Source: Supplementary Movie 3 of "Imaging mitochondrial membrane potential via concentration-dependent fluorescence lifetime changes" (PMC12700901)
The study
The authors use PK Mito Deep Red (PKMDR), a far-red, positively charged dye of low phototoxicity that stains the mitochondrial inner membrane, with fluorescence lifetime imaging microscopy (FLIM). They read the dye's lifetime as a measure of membrane potential: a shorter lifetime is taken to mean a higher potential, a longer lifetime a lower one. They apply it to cells, oocytes, embryos and tissues.

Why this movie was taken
It is a time-lapse test of the method in a living neuron. The cells are primary hippocampal neurons from neonatal Sprague-Dawley rats, stained with PKMDR (10 or 250 nM for 20 min; which dose was used here is unclear); no drug treatment is mentioned. Single panel, confocal FLIM. Colour codes fluorescence lifetime, not different dyes; the frames carry no colour key, and the text does not say which end of the scale is long or short. 81 frames, 11 s apart, clock 00:00 to 14:40 (min:s). Scale bar 20 µm.

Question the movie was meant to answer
Where are mitochondria in the neuron, do they change position over time, and how does their lifetime compare between places and times?

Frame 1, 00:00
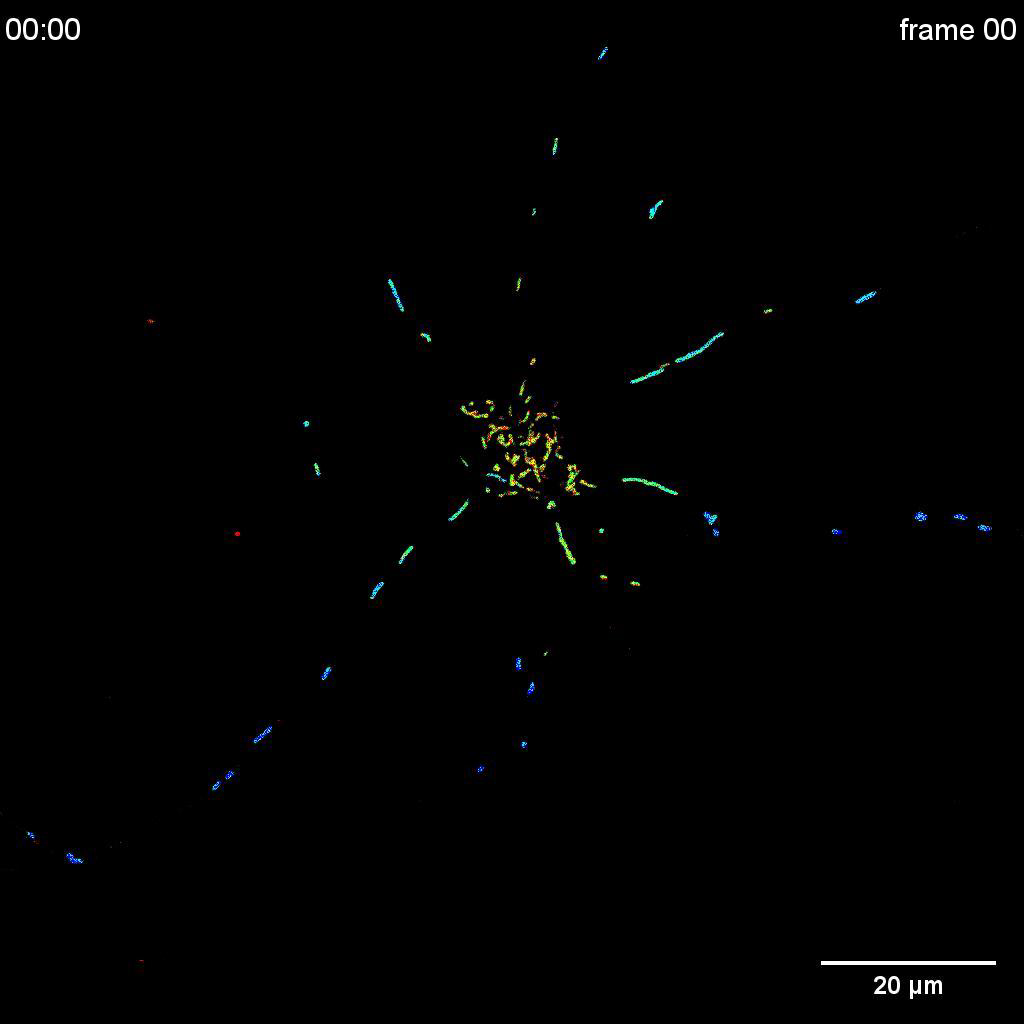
A cultured rat hippocampal neuron is spread flat, its mitochondria packed into the cell body and strung along neurites that are themselves unstained and can only be inferred from the rows of organelles. Respiratory-chain proton pumping holds the inner membrane negative inside, driving ATP synthesis and calcium uptake and drawing in cationic PKMDR. From other work, kinesin and dynein carry neuronal mitochondria along microtubules, while many stay anchored to supply local demand. The movie asks which of these move, and whether potential, read as dye lifetime, differs by place or time.

At the start, the soma holds a crowded network of short, curved mitochondria about 15 µm across. Proximal neurites contain straight, elongated ones, several micrometres long and aligned with the process, whereas most distal ones are short and widely spaced. Lifetime is already graded: somatic mitochondria sit toward one end of the scale, proximal ones are mostly intermediate, and many distal ones lie at the other end. The gradient is imperfect, since a few small neurite mitochondria still resemble the soma.

This suggests that potential varies with distance, but without a colour key the frame cannot say which compartment is more polarised. Differences in dye loading or local membrane environment could also contribute. Motility cannot be judged yet.

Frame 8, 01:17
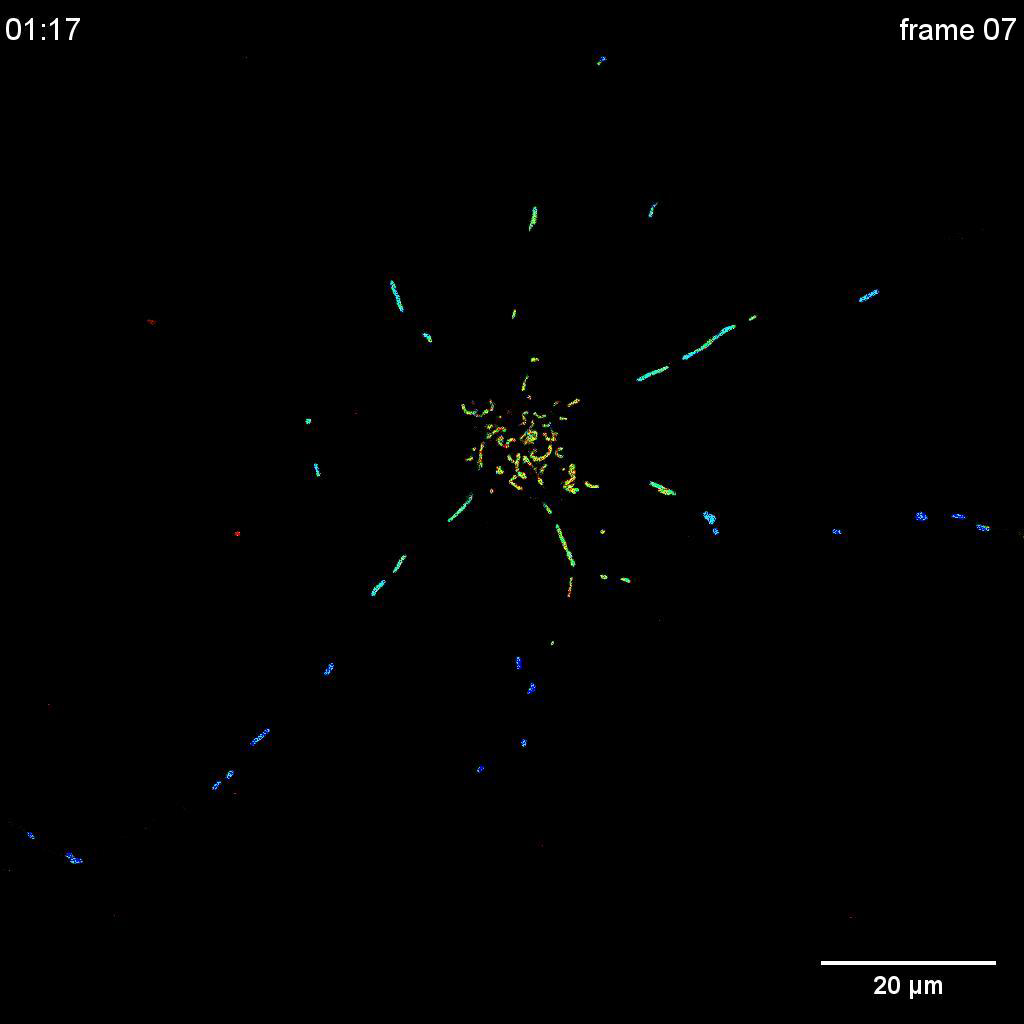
The neuron is redistributing a subset of mitochondria while most of its distal ones stay put, as expected if motors carry some and anchoring holds others. In one neurite, a mitochondrion travels about 8 µm toward the soma, averaging roughly 0.1 µm/s, while at least one smaller one comes outward to meet it. They now form a single longer body with a stationary organelle, through fusion or simple overlap. Such opposed traffic suggests that kinesin and dynein are both active, though neither is labelled.

In another neurite, a small soma-like mitochondrion makes a short excursion: it is just outside the cell body at 00:22, advances about 2 µm to the inner side of a long docked neighbour by 00:33, then returns to the soma by 00:55 without passing it. Near the soma, an elongated mitochondrion is replaced by a shorter remnant after an inner piece separates from it: fission, or two overlapping organelles parting.

The lifetime gradient persists. The clearest travellers have intermediate or soma-like lifetimes, whereas distal mitochondria at the opposite extreme barely move, hinting that mobility and membrane state are related, but both also vary with distance.

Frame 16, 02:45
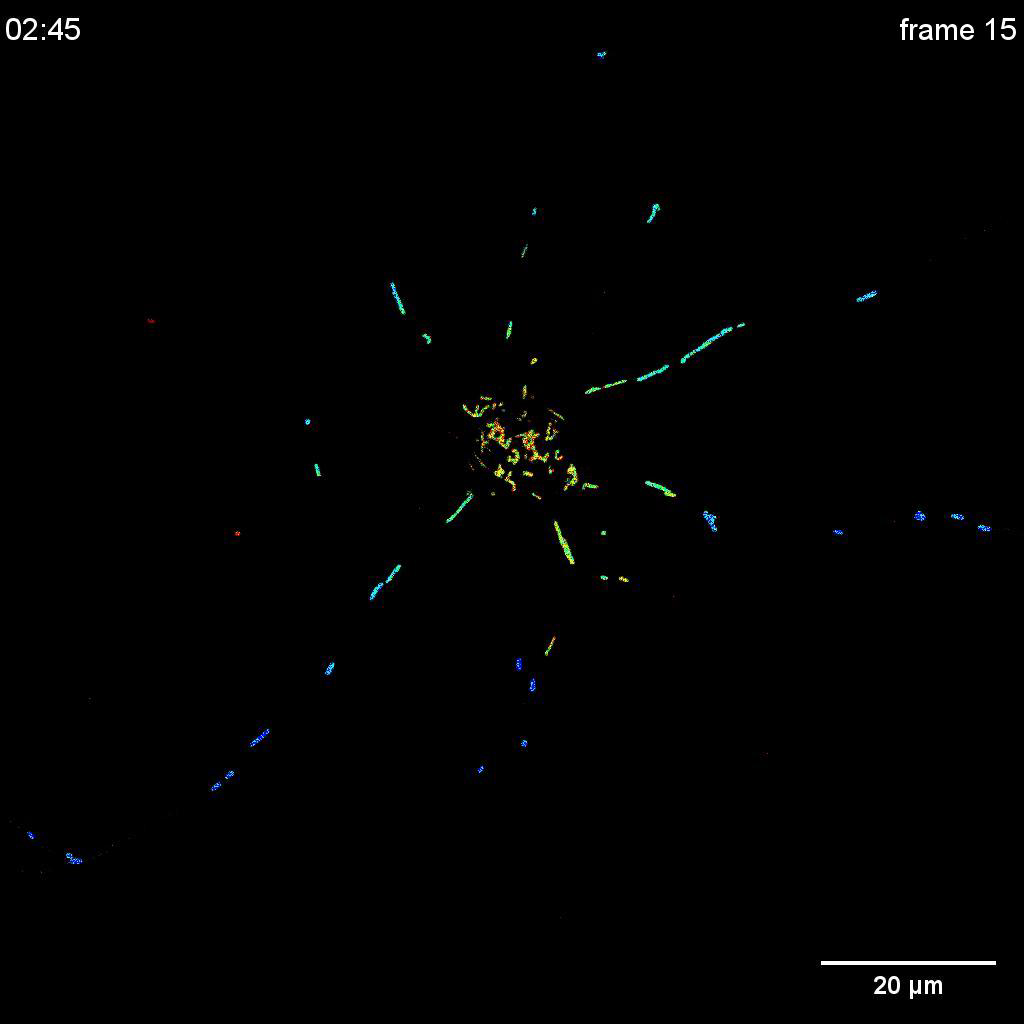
The neuron is now exporting mitochondria as well as retrieving them, in stop-and-go runs typical of motors switching between engagement and pausing. In the neurite where organelles had joined, the contact lasts only seconds: the body breaks up, a small stationary mitochondrion stays behind, and a larger one runs about 12 µm toward the soma in some 45 s before slowing. The two differ in lifetime, which favours overlap or a brief touch over lasting fusion, since a shared inner membrane should equalise potential.

In another neurite, a slender mitochondrion moves outward about 7 µm, pausing midway, and keeps its soma-like lifetime as it nears distal neighbours at the opposite extreme. Lifetime therefore seems, over this minute or so, to be carried by the organelle rather than reset by location. An elongated mitochondrion also appears just outside the soma and advances outward, probably newly exported.

Most distal mitochondria remain docked, and the overall gradient is unchanged.

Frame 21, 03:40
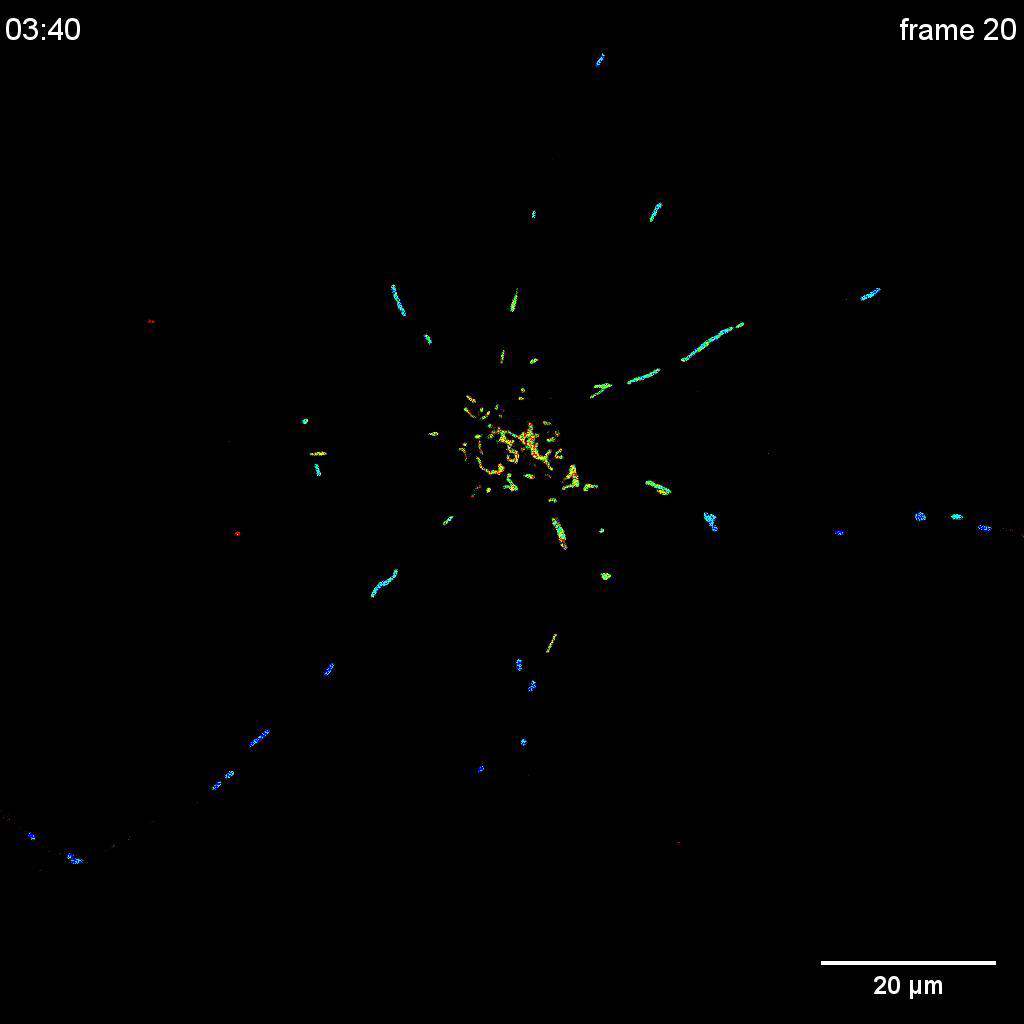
The neuron has sent a mitochondrion out of the soma in a fast, nearly uninterrupted run, probably on kinesin. It appears beside the cell body at 03:07 and travels about 11 µm in 33 s (roughly 0.3 µm/s), reaching two nearly stationary mitochondria while keeping its soma-like lifetime. The slender mitochondrion exported earlier has stalled, yet still contrasts with its distal neighbours, further evidence that location does not quickly reset lifetime.

In another neurite, two mitochondria meet at 03:29 and separate within 11 s, the larger now farther out, so they probably passed each other. Elsewhere, a neighbouring pair has looked continuous since 02:56, though its two ends still differ in lifetime, and two small mitochondria have just joined; fusion is possible, but so is contact. A long mitochondrion near the soma abruptly shortens to an outer remnant, through fission or two overlapping organelles parting.

Most distal mitochondria remain docked. One shifts toward intermediate lifetime without moving, perhaps a local change in potential, but two frames cannot exclude noise.

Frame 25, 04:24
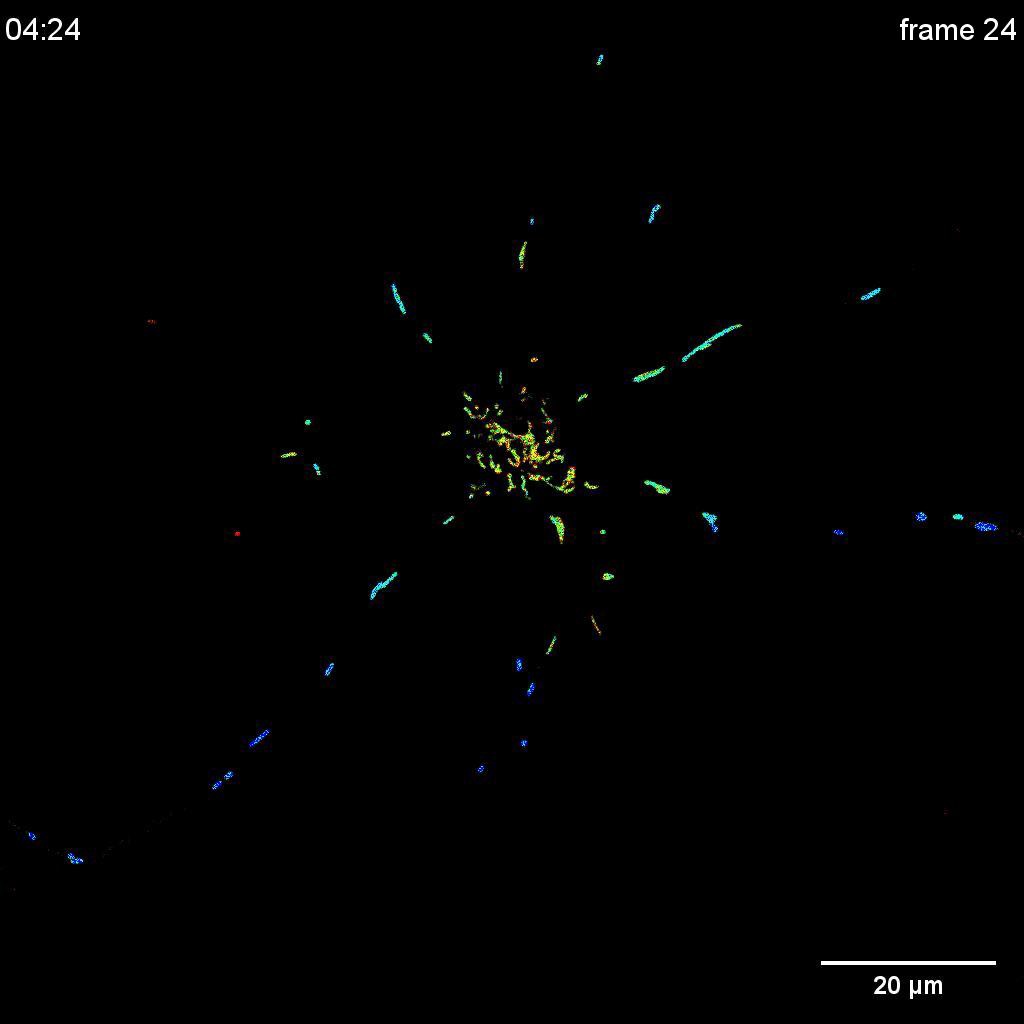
The neuron keeps exporting soma-like mitochondria, in short runs separated by pauses. In one neurite, a mitochondrion advances about 5 µm in the first 22 s, then stops; the traveller that left the soma at 03:07 passes its two neighbours, then slows, still soma-like. Elsewhere, a thin mitochondrion emerges from the outer end of a large stationary one by 04:02, through fission or by sliding out from beside it. It pauses, then one about 7 µm farther out, probably the same organelle, appears within 11 s (about 0.6 µm/s, suggesting kinesin).

Of two mitochondria lying together near the soma, one appears to go outward and the other retreats. A docked neighbour then thickens rather than lengthens, so the arrival probably lies alongside it without proven fusion.

At the far end of another neurite, a mitochondrion with distal-type lifetime appears to come inward from beyond the field and abut a docked one. This weakens the earlier link between lifetime and mobility, though the overall gradient persists.

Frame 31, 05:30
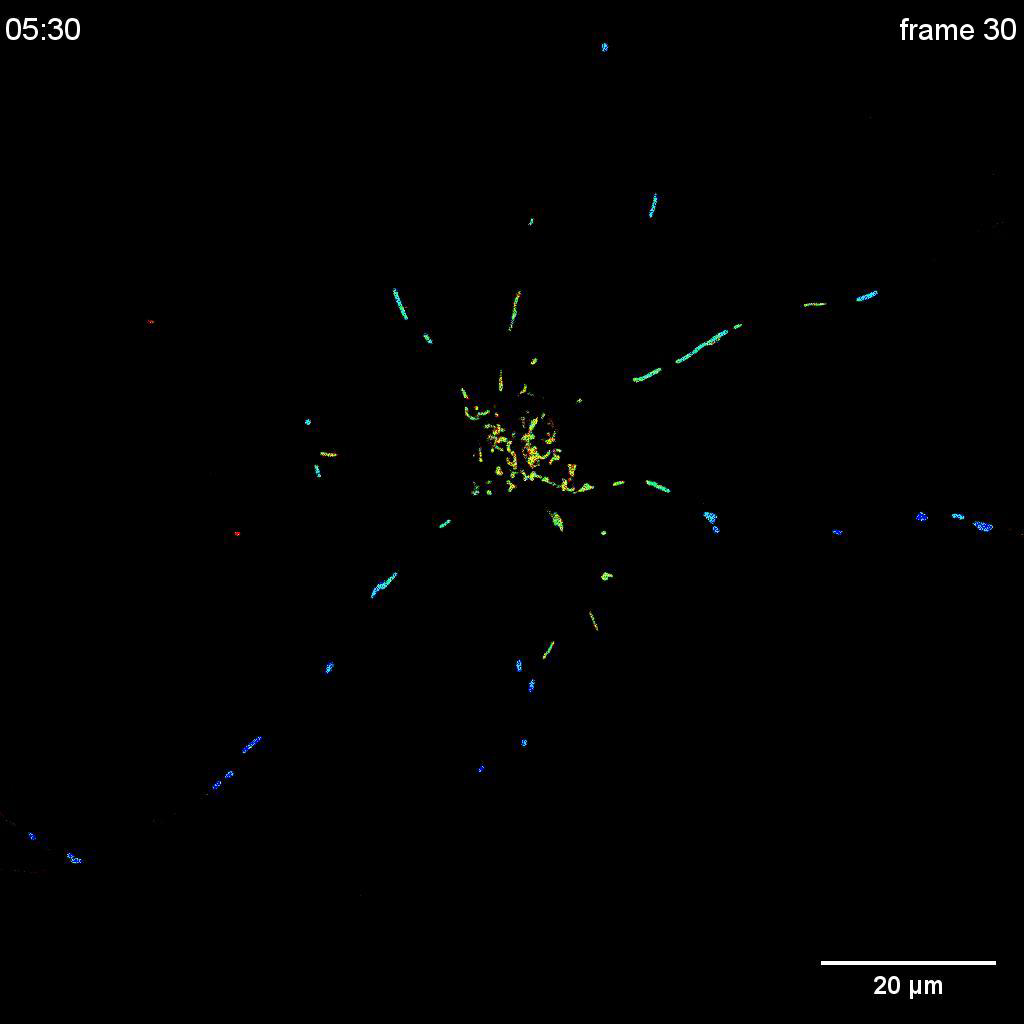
The neuron keeps shuttling soma-like mitochondria past docked ones, and one now reverses. In one neurite it shows as a thickening of a docked mitochondrion at 04:24, then probably at the inner end of the next, longer one, and at that one's outer tip by 04:46. It breaks free at about 0.5 µm/s, touches a distal mitochondrion at 05:19, then backs off almost 4 µm toward the soma. Both docked mitochondria remain, and the traveller keeps its soma-like lifetime, so it probably slid alongside them without lasting fusion. The outward run suggests kinesin and the reversal dynein. The short piece left at the long mitochondrion's outer end lay there before the traveller came, so it is a separate small organelle uncovered again, not a product of fission.

Retrieval is also active. One mitochondrion withdraws about 6.5 µm, mostly in the last 22 s, and another creeps 4–5 µm inward past a neighbour of different lifetime. Near the soma, a thick body thins as a soma-like piece separates inward, again consistent with overlap.

Most distal mitochondria stay docked, and the gradient persists.

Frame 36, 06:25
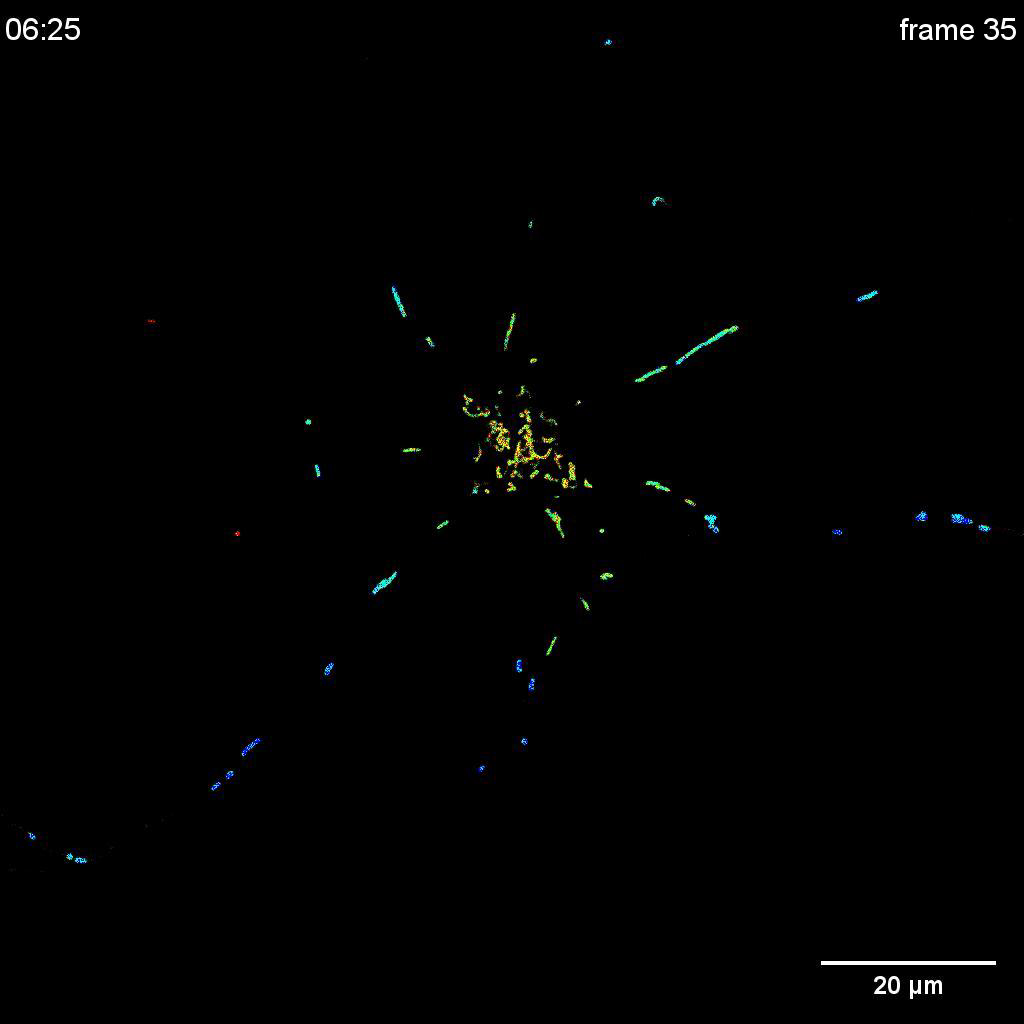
The neuron is now mainly retrieving mitochondria, probably through dynein, with outward traffic continuing in one neurite. The mitochondrion that reversed in the previous interval creeps inward until 06:03, then runs about 3.5 µm in 11 s. By 06:25 it has vanished as a separate body, and the long docked mitochondrion's outer tip is continuous and soma-like there. Because the short outer piece is also absorbed, this could be fusion, though overlap fits equally well: the rest of the long mitochondrion keeps its own lifetime.

In another neurite, a soma-like mitochondrion leaves two docked ones behind and returns about 9.5 µm toward the cell body. In a third, one pauses at the inner end of an intermediate-lifetime mitochondrion, appears beyond it 11 s later (about 0.6 µm/s), then stalls beside a distal pair. It keeps its soma-like lifetime, again showing passage without mixing.

The distal pair at one neurite's far end separates, with a slight shift toward intermediate lifetime, which argues against stable fusion there. Most distal mitochondria remain docked, and the gradient persists.

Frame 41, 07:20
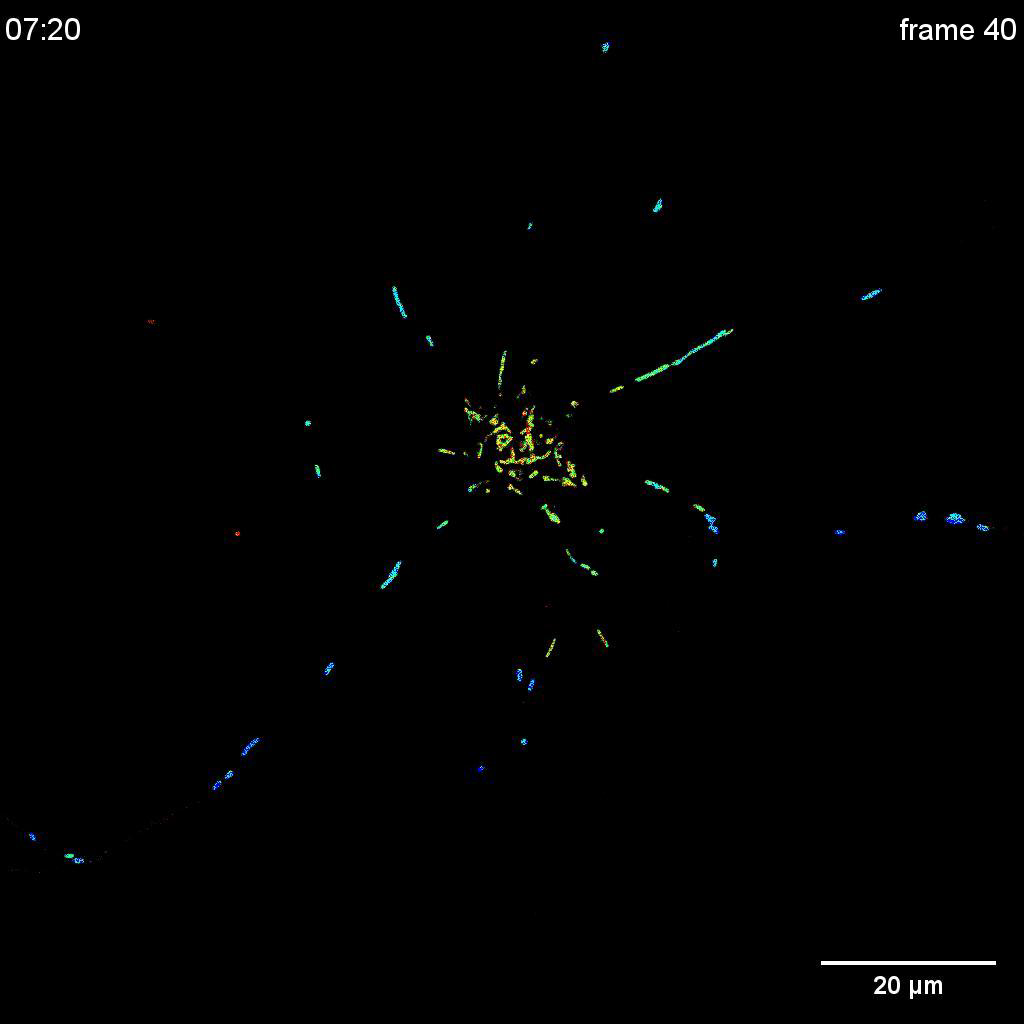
The neuron is moving mitochondria in both directions again, with several motor runs starting in the last 11 s. Two soma-like mitochondria in separate neurites each jump about 4 µm toward the cell body, consistent with dynein. One newly exported by 06:47 runs outward at about 0.3 µm/s, then stops just short of a docked proximal mitochondrion. Another advances about 4 µm outward in two steps separated by a stall of over 30 s. Traffic is not only soma-like: at 07:20 a small mitochondrion nearer the distal type appears about 4.5 µm beyond a docked distal pair, having run in or come into focus.

At the long mitochondrion's outer end, the small tip piece separates again by 06:47 and rejoins at 07:20, so the join at 06:25 was probably contact or overlap. Near the soma, a thick body shortens as a thin piece appears about 3 µm beyond, through fission or sliding apart.

One far-distal mitochondrion becomes almost soma-like in place at 06:47, then holds an intermediate lifetime to 07:20, while its touching neighbour changes little: a local change in potential, or a mobile organelle overlying it. The overall gradient persists.

